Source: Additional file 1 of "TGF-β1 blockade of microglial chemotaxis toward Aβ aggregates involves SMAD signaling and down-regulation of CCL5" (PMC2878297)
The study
The authors use cultured BV-2 cells, a mouse microglial cell line, to test how the signalling protein TGF-β1 affects the behaviour of microglia exposed to aggregated amyloid-β (Aβ) peptide, a component of Alzheimer's plaques. They combine time-lapse recording with cell tracking, transwell assays and molecular measurements.

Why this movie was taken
It is the control recording in a set of four (control, Aβ, TGF-β1, and TGF-β1 plus Aβ). These cells received neither Aβ nor TGF-β1. Cells were seeded in a 35-mm plate and left for 2 h before the experiment. It is a single greyscale panel that looks like phase contrast, with no fluorescent marker described for the control. The methods imply about 3 min between recorded frames; the file contains many repeated frames, so the exact timing and total duration of this movie are unsure. No clock or scale bar is visible in the frames supplied.

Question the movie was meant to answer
How do untreated BV-2 cells look, move and position themselves relative to one another over time?

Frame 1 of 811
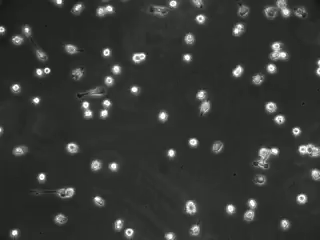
These are BV-2 cells, an immortalised mouse microglial line, resting on plastic with neither Aβ nor TGF-β1 added. Microglia are the brain's resident macrophages. From other work, they crawl by pushing out actin-rich lamellipodia, gripping the substrate through integrins and pulling in the rear with myosin, and chemoattractant receptors can bias that crawling toward a target. With no aggregated peptide to approach, this culture shows the baseline: how far the cells spread, roam and associate on their own.

About two hours after seeding, the population is only partly spread. Most cells are still compact and round, and their thickness gives them the bright phase halo of weakly flattened cells; a few could instead be rounded for mitosis or dying, which one frame cannot settle. A minority have flattened, looking dimmer with granular interiors and ruffled edges, and several are polarised: one trails a long, thin process, probably a tail still stuck to the dish, and others are drawn out into spindles. Cells lie scattered as singles, pairs and small groups, with wide empty ground between them. The touching pairs may be recent daughters, or neighbours that settled or met by chance, so they are not yet evidence of attraction.

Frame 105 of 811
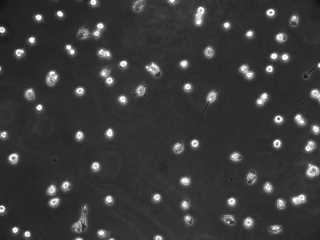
The untreated BV-2 cells are motile but do not gather: they wander, meet and part, leaving the population scattered as singles and small, changing groups. The four round cells near the flattened spindle on the left drew into two tight pairs, then this group broke up, which fits chance encounters with weak adhesion better than lasting attraction. Another nearby pair stayed together far longer, so some contacts do persist.

Individual cells switch shape repeatedly, spreading or elongating and then compacting, probably through cycles of actin protrusion and myosin-driven retraction. The long tail at lower left shortened early, supporting a stuck rear that let go. A thin strand linking two cells at upper left lengthened, then was lost. A central spindle crept slowly with its tail still trailing.

Most cells remain compact, so their roundness is not just a brief stage after seeding, as I had implied; these cells probably grip the plastic weakly.

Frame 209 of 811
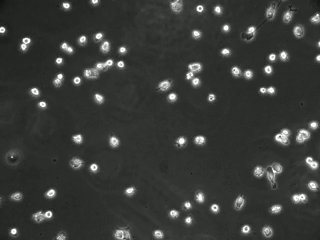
The untreated cells keep making and breaking contacts, so association here is reversible, as expected of motile cells with weak mutual adhesion. Toward the lower right, two flattened cells met, a third crawled over to join them, all three separated into rounder single cells, and by now they are close again, one stretched between the others. That recurrence could be chance or short-range signalling; it does not show directed attraction. A compact pair nearby stayed together throughout, even as another cell joined and left.

Some groups grow by division as well as by meeting. At the right, an isolated round cell elongated and became two-lobed within a few recorded images, with no neighbour joining it, so this was very probably mitosis. Both lobes then flattened, as living daughters do, stretched into a chain with the round cell above and ended as a compact trio.

The central spindle lost its tail and rounded up almost in place, so retraction need not produce travel. At the left edge, a long-stationary round cell has apparently become a dim, ringed body, probably detached and out of focus, or dying.

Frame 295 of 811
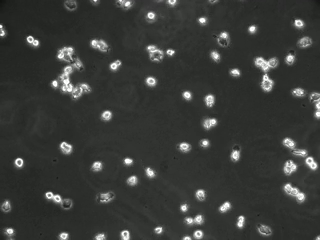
The untreated cells are now associating more: contacts accumulate faster than they break, so my earlier statement that they do not gather was too strong. At upper left, scattered singles and pairs formed a cluster that loosened, then regrouped nearby into the current irregular chain. At upper right, two pairs and nearby singles converged into a loose group that has kept rearranging without dispersing. Arriving cells are probably held by weak adhesion; locally secreted attractants or recent divisions could contribute, and the frames do not separate these.

One spindle near the right side appears to have crawled up to that upper-right group while its rear tail shortened, so here retraction did accompany travel, unlike in the central spindle. Motility still varies: a compact doublet near the right edge barely moved.

The dim ringed body at far left was soon replaced by a sharp, round cell that then stayed put, favouring a cell lifted out of focus that resettled over one that was dying, although a different cell could have landed there.

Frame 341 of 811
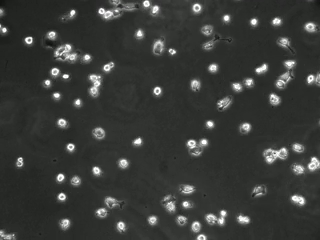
The untreated cells are breaking up their largest clumps while keeping many small groups, so contact is being redistributed more than lost: touching groups still hold over two fifths of the area covered by cells. The upper-left chain first split into two clumps; the lower one then shed single cells, leaving a small chain, while the upper clump partly held together. The upper-right group also loosened into pairs and singles. Meanwhile a new cluster formed near the lower right, suggesting that weak adhesion holds a few cells together more easily than many.

One upper cell drew out a thin, branched process while its body shifted the other way. Because the tip also advanced, this looks like active protrusion, probably actin-driven, rather than only a stuck tail. Another cell, right of centre, flattened and then compacted again while relocating only modestly.

The isolated round cell at far left became a doublet in place and stayed one. With no neighbour to join it, division is likely, and its earlier roundness may have been partly mitotic; fragmentation during death remains possible because the two lobes are small.

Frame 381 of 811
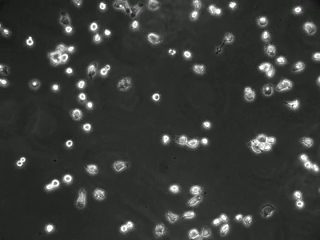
The untreated cells show growth and break-up of groups side by side, which supports a near balance between weak adhesion and crawling. The cluster near the lower right grew: a lone cell above it moved down, flattened broadly on reaching its edge and was then drawn into a tight clump, probably by spreading over its neighbours and then contracting. Meanwhile, three cells above formed a chain, repeatedly parted and regrouped, and finally came apart. At lower left, two cells met, overlapped and separated cleanly; one then put out a short, dark process toward the other and lost it as they moved apart. That brief reach looks more like a new protrusion than a membrane bridge left from their contact.

A compact cell left of centre travelled steadily to the end of the central row without visibly flattening, so roundness here does not mean immobility.

The upper cell with the branched process lost it, and what is probably the same cell now trails a process behind its body, so its polarity seems short-lived. The far-left doublet turned, but neither lobe spread or left, so division is less secure than I suggested.

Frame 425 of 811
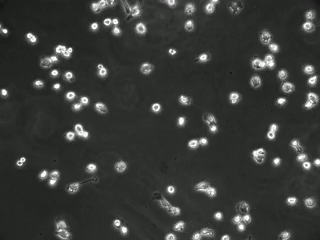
The untreated cells are still dispersing and regrouping locally, yet the overall balance has moved toward contact: touching groups now hold over half of the area covered by cells, against about a quarter around frame 105. The lower-right clump, which I described as growing, broke early into a smaller clump, a neighbouring pair and a single, and the central row shed cells too. Meanwhile, upper-right cells gathered into a column that soon came apart, leaving a compact trio beside singles. Single contacts therefore often yield to crawling, but new ones form at least as fast. The remaining lower-right clump extended a dark foot, then compacted without dissolving.

As the column broke up, one cell there stretched into a straight bar with both ends flattened, and by the next view no bar remained, only rounded cells. Opposing protrusions probably pulled against each other until one adhesion released. At lower left, a cell drew out a long process with a bulbous tip as its body edged away, which fits a tethered tail, although slight tip advance leaves active extension possible.

The far-left doublet stayed unchanged, so dead or dying cells now seem at least as likely as recent daughters.

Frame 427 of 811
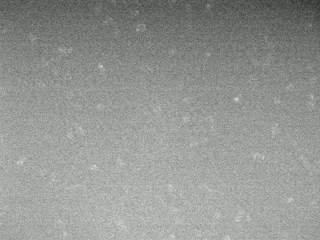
The BV-2 cells have probably not changed their behaviour here. Contrast collapses across the whole field at once, which points to stray light or an exposure fault rather than mass detachment, lysis or synchronous flattening, since cells responding biologically would not all fade together, along with the empty dish around them.

What still shows through supports this. Faint traces remain where cells lay just before: the upper round cell, the lower-right clump, the group of small round cells below it and the far-left doublet. The population therefore seems to be still attached and scattered in much the same arrangement, as expected for crawling cells over so short an interval.

Protrusions, cell-cell contacts and viability cannot be read in this frame, so it neither supports nor weakens the idea of weak, reversible adhesion, and it does not settle whether the far-left doublet is dying or recently divided.

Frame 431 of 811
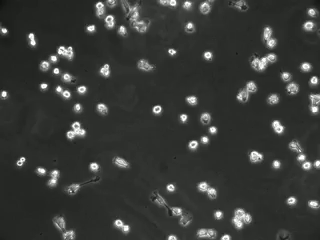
The untreated BV-2 cells are still attached, refractile and scattered as singles, pairs and small clumps, so the collapse of contrast was an imaging fault and not detachment or lysis. The brightest traces in the faded frame lie at or close to cells seen now, including the lower-right clump and far-left doublet, so any movement in between was small. The trace I called an upper round cell falls on a broad, ruffled one, so shape could not be trusted in that frame.

Adhesion differs between cells at this moment. Most remain compact, while the lower-left cell keeps its long process ending in a thin, dark foot that probably grips the plastic. Near the lower centre, a flattened cell reaches a compact neighbour through a narrow process, and that neighbour touches another spread cell. This contact could be a protrusion or a retraction tether. The far-left doublet keeps its two small lobes, leaving death or stalled daughters unresolved.

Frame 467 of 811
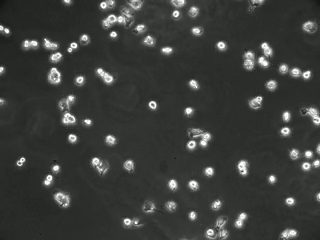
The untreated BV-2 cells can pull themselves toward an anchored process, not only retract it from behind. At lower left, the cell's dark foot held its place while the process thickened and shortened; the body then left its old site and a compact cell appeared where the foot had been, next to a round neighbour it soon touched. My tethered-tail reading now looks less likely: the foot probably served as a front anchor for myosin-driven contraction, though elastic recoil toward a stuck tip remains possible.

The lower-centre process kept its dark foot after its compact neighbour moved off, so it gripped the plastic rather than that cell. It later shortened, and the body compacted partway toward the foot before flattening again.

Contacts remain reversible. A compact doublet at right spread, stretched between two dark feet, then resolved into two separate round cells, while the lower-right clump shrank to a pair. The far-left doublet stays inert, favouring dead or dying cells.

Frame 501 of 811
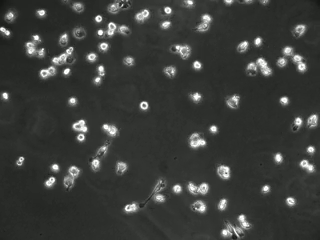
The untreated BV-2 cells are using anchored feet in more than one way, so a foot does not by itself mark a cell's front. The lower-centre cell changed polarity: its earlier process was lost, and a dark foot formed on the opposite side. That foot held roughly its place while the body moved away and the process between them thinned, as expected of a tail that myosin-driven retraction has not yet freed. Near the right side, another cell did both in turn: it put out a dark foot, moved its body onto that foot, trailed a thin tail from its old position, then pulled the tail in and rounded up. There the foot was the front and the tail the releasing rear.

At lower left, a cell parted from its neighbour, touched the small doublet, then extended a foot back to what is probably the same neighbour and followed it there. This could reflect local signalling or chance re-encounter. Above and to the right of them, a stretched cell now bridges two groups.

Upper-left cells joined into a column, broke apart and regrouped, so contacts remain reversible. The isolated central cell stayed round and hardly travelled, and the far-left doublet remained inert, so motility varies widely.

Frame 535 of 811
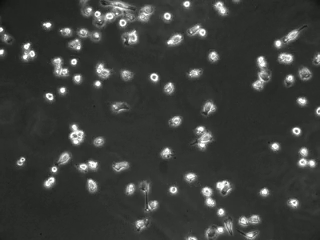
The untreated BV-2 cells are sampling neighbours by extending and retracting, and only some contacts last. At left, the bridging cell let go of the upper group and shortened into the lower one, which later broke apart. Left of the central clump, a cell that had left it flattened, reached back toward it, then rounded up without rejoining. Retraction evidently can win over contact, which argues against strong attraction there. By contrast, a round cell joined a compact trio at left and that cluster held together, so adhesion probably varies between cells.

At lower centre the foot stayed nearly fixed while the body drew back, then moved off again on a thinner process. It therefore acts as a lasting anchor rather than simply a tail awaiting release. Cells also gathered around a long, stretched cell at the top edge.

The isolated round central cell, which I said hardly travelled, moved upward late without visibly spreading, perhaps by crawling or by weakly attached drift. The far-left doublet stayed inert.

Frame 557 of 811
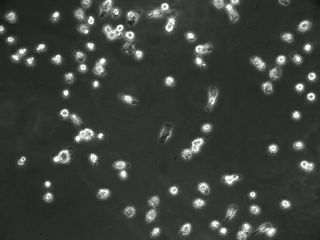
The untreated BV-2 cells are both joining and leaving groups, and one encounter near the centre shows crawling overcoming contact. A cell left of the central clump, probably one that approached from that side, flattened to a thin sheet, touched the clump and stretched between it and the dish. It then pulled free, still flat. Its grip on the plastic probably exceeded its grip on neighbours. Meanwhile, a cell from below crept up to the same clump and now touches it.

The lower-centre process shortened early as its body moved back toward the foot. A cell there, probably the same one, then stretched along a new axis with a dark foot at its lower end and compacted, so no distinct foot remains and that anchor was less lasting than I said. Above the clump, another cell's foot stayed put while its body stretched away, then followed, as expected of a releasing rear adhesion.

At lower left, an incoming cell met the one with a process, and both compacted into a small group. The round cell that had been isolated kept moving upward, about four cell widths in this interval without visible spreading, and has now come up against cells near the top. The far-left doublet stayed inert, so whole-field drift is unlikely.

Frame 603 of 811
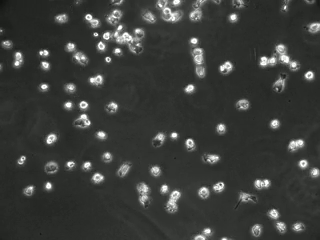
The untreated BV-2 cells still trade contacts, but one cell shows how a protrusion sets direction. Near the lower right, a cell with a thin tail put out a dark foot at its opposite end. That end branched into two arms, then the body moved up into a broad, flat front while the tail still lagged. Competing actin-driven protrusions probably pulled the body forward against a slowly releasing rear. A neighbour's long process shortened and vanished as that cell compacted.

At upper right, neighbours drew into a tight clump, then loosened into a chain. One member crawled off alone, while another stayed below and stretched a foot back toward the group. The central clump broke into singles. Above and right of the centre, a stretched cell compacted, flattened, touched a neighbour, left it, and joined a pair to form a column. The neighbour became two-lobed, so division is possible.

The upper-left cluster rearranged but persisted. The round cell that had travelled upward stayed with the group it reached near the top, so its run ended in contact, though one case cannot show attraction. A different, granular single cell moved sideways and now lies compact below the new column. The far-left doublet stayed inert.

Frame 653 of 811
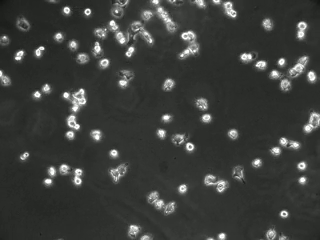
The untreated BV-2 cells still switch between independent crawling and temporary association. At left, a two-lobed group stretched toward a dark foot, then compacted; nearby singles and pairs, including one elongated cell, later joined it in a chain that has now split into two clumps. Weak adhesion probably let crawling or contractile forces divide the chain without dispersing it completely.

The column right of the upper centre broke up early. One cell, probably a former member, flattened and drew out between two dark feet, stayed stretched, then appears to have shortened toward the remaining group. Opposing grips probably held it until one released.

At lower right, the tail tip stayed nearly fixed while its body swung around it. The tail then shortened and vanished, as expected when a rear adhesion releases; a new thin process now points another way.

The single cell below the former column, granular in the last interval, rounded up, drifted left and then spread modestly again, showing that one cell can switch between compact and spread states. The far-left doublet remained inert.

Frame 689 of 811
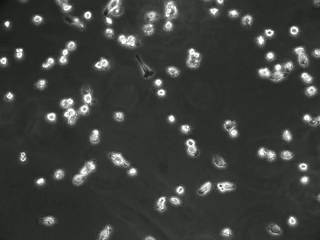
The untreated BV-2 cells are pulling against anchored rears, with different outcomes. Above and left of centre, the flat member of a pair rounded up, parted from its partner, then flattened again so thinly that it lost its halo. It polarised: its narrow upper tip stayed put while a broad front advanced the other way, stretching the cell between them. Actin-driven protrusion probably outpaced rear release. At lower right, the thin process noted before proved to be a tail: its tip held while the body moved away, then it disappeared quickly and the cell compacted, as expected when the rear adhesion lets go.

Contacts remain reversible. A cell left the lower of the two left clumps, reached back to it through a thin link, then lost the link and rounded up. The upper-right group spread into a web of dark, stretched cells before compacting again. Near the centre, a spread cell moved around a nearly stationary round one and stayed beside it. The far-left doublet only turned.

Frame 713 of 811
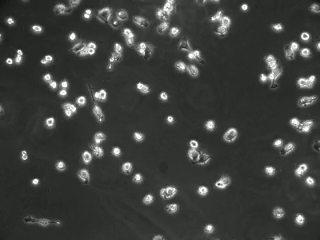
The untreated BV-2 cells keep using opposing anchors, and how each tug resolves decides whether they travel. At left, a grouped cell pushed a broad dark foot downward, stretched, then broke from its neighbours as its body followed. Its thin tail tip stayed almost fixed, so protrusion and contraction probably overcame cell-cell adhesion before the rear released. At lower left, a compact cell spread quickly into a bar with a foot at each end and has stayed stretched, barely shifting; balanced traction probably stalls it.

The thin polarised cell above and left of centre shortened, then elongated along a new axis, so its earlier front did not persist. One member of the round pair beside it crossed to it, and the two now form a compact doublet. A nearby cell reached an upper chain while its foot held, then lost most of that stretch as the chain broke up.

Contacts thus remain reversible. The far-left doublet stays inert.

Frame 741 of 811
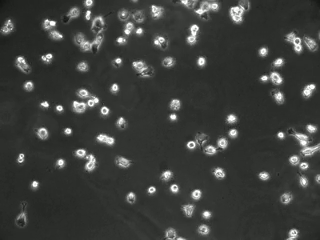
The untreated BV-2 cells are resolving several opposed pulls by letting one end go, and that can reverse their course. The stretched cell at left thickened its thin tail into a dark upper foot while extending another foot below. A grouped neighbour then spread across to its upper part. Soon the long shape was gone and compact cells clustered by the upper end, so the body probably contracted back toward its old rear; the earlier downward escape did not last. At lower left, the bar quickly compacted near its left end, so the stall was temporary. That cell later grew a process along a roughly perpendicular axis, as expected if actin protrusion restarts at a new site.

In the upper centre, a long stretched cell between groups likewise shortened into a compact cluster. Near mid-field, a round cell moved close to another, isolated round cell and spread slightly without clear contact; attraction is not shown. The far-left doublet stays inert.

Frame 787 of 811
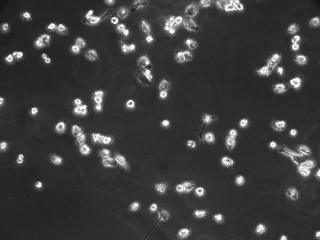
The untreated BV-2 cells are crawling away from stuck rears while still exchanging neighbours. Right of mid-field, one cell advanced upward and then turned its broad front sideways, yet its dark, thin process stayed attached behind it. Near the bottom edge, another body crept upward as a straight tail lengthened toward the edge. Front protrusion is probably outpacing release of rear adhesions in both.

Beside the first of these, the long-stationary round cell became two-lobed in place, with no neighbour joining it; the lobes soon shrank and dimmed instead of spreading. This repeats what the far-left doublet did, and fits death during or after an attempted division, or fragmentation of a dying cell. The far-left doublet stayed inert.

At lower left, the perpendicular process I had linked to restarted protrusion did not lead the cell: it was quickly withdrawn, and the compact body moved the opposite way and apparently left the field.

In the upper centre, a paired cell stretched out a foot, lost it, and pulled into a clump. The clump then loosened, and a spread cell, probably its flat lower member, reached the round cell below. That round cell had compacted and moved away from the isolated one, further weakening the case for attraction between them.

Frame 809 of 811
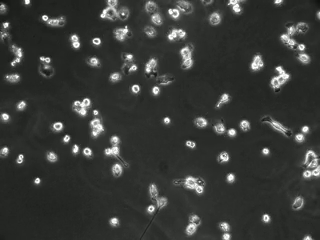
The untreated BV-2 cells end the recording crawling against anchored rears and swapping partners, but with far more of them in contact than early on: touching groups hold about three fifths of the cell-covered area. No single aggregate dominates. Right of mid-field, the trailing cell kept moving up and outward, its tail thinning as it stretched beside a round neighbour. The long link then vanished, leaving a compact body with a short stub, as expected when protrusion and contraction free the rear. The cell near the bottom edge advanced while its tail stayed attached, and a spread cell now touches it.

Traction is starting in some cells as it ends in others. At right, a compact cell quickly became a bar with a dark foot at each end and kept lengthening, while the stretched cells below shortened into a compact group.

In the upper centre, a mixed clump tightened, then split in two. Below it, the spread cell swung around its round partner, parted, touched it again and then moved up against part of the split clump, so that contact was brief but repeated. Both small doublets stayed inert, favouring dead or dying cells over active daughters.

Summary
These untreated BV-2 microglia crawl by protruding, gripping the plastic and contracting. Single contacts are reversible, yet grouping rises overall. Times are frame numbers; the file holds about 274 distinct images, or roughly 13.5 h if they are 3 min apart. At frame 1 most cells were compact, with a few spindles and flattened cells. By 105 they were wandering, meeting and parting, with about a quarter of cell-covered area in touching groups. A round cell at the right very probably divided soon after, and its daughters spread. Contacts accumulated by 295; the largest clumps broke by 341 while small groups persisted. By 425 groups held over half of the cell area, and by 787–809 about three fifths. The fade at 427 was an imaging fault; the cells were intact at 431.

From 467, anchored dark feet showed varied roles: some bodies moved onto their foot (467, 501), while others moved away from fixed tips (501, 653, 689). Opposing feet stretched bars at 713 that had collapsed by 741. By 787–809 cells crawled ahead of long tails, some of which released, while new bars formed. Actin protrusion and myosin contraction are inferred from shape, not measured.

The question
The movie answers partly. Untreated cells are mostly compact and bright, switching into flat, spindle, bar or tailed shapes (1, 501, 809). They wander with very unequal motility: for cells that could be tracked over 24 recorded steps, net displacement was typically about 1.3 cell widths, under a third of the path. They position themselves as singles, pairs and changing small groups: chains and clumps form, and most split (295, 341, 381, 425, 653). The share of cell area in touching groups still rose from about 0.25 to 0.6. Random placement at matched density gave only about 0.2 early and 0.25–0.3 late, so crowding alone does not explain it. Weak adhesion, unseparated daughters or short-range signalling could; I saw no consistent directed attraction. Cells also ended unevenly spread, denser toward the top of the field and sparse at lower left. Effects of Aβ or TGF-β1 require the other recordings, measured the same way.

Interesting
1. A foot does not define the front. Cells contracted toward anchored feet (467, 501) or left them behind (501, 689), and the lower-left bar later restarted on another axis (741). Polarity may be set by which adhesion fails first. The behaviour is fairly sure, the mechanism is not. Test: image paxillin and F-actin live, inhibit myosin, and vary the coating.

2. Round cells can travel without visible spreading (381, 535, 557). One nearly stationary cell suddenly moved about six cell widths in eleven recorded steps and stopped against cells near the top. This could be weakly adherent amoeboid crawling or passive displacement; the inert far-left doublet argues against whole-field drift. Moderately sure. Test: use interference reflection to see contact, add fixed beads to detect flow, and inhibit actin.

3. The population grows: cell-covered area, divided by the size of a single cell, gives about 80 cells early and 110 at the end, while single cells keep the same area. Division, immigration or late settling could contribute. One round cell split into lobes that spread (209), whereas two stationary round cells became two-lobed and stayed small and inert (341, 787), so rounding may end in division or in death. Moderate confidence, since clumps are hard to count. Test: label nuclei, add a death marker, and track lineages and edge crossings.

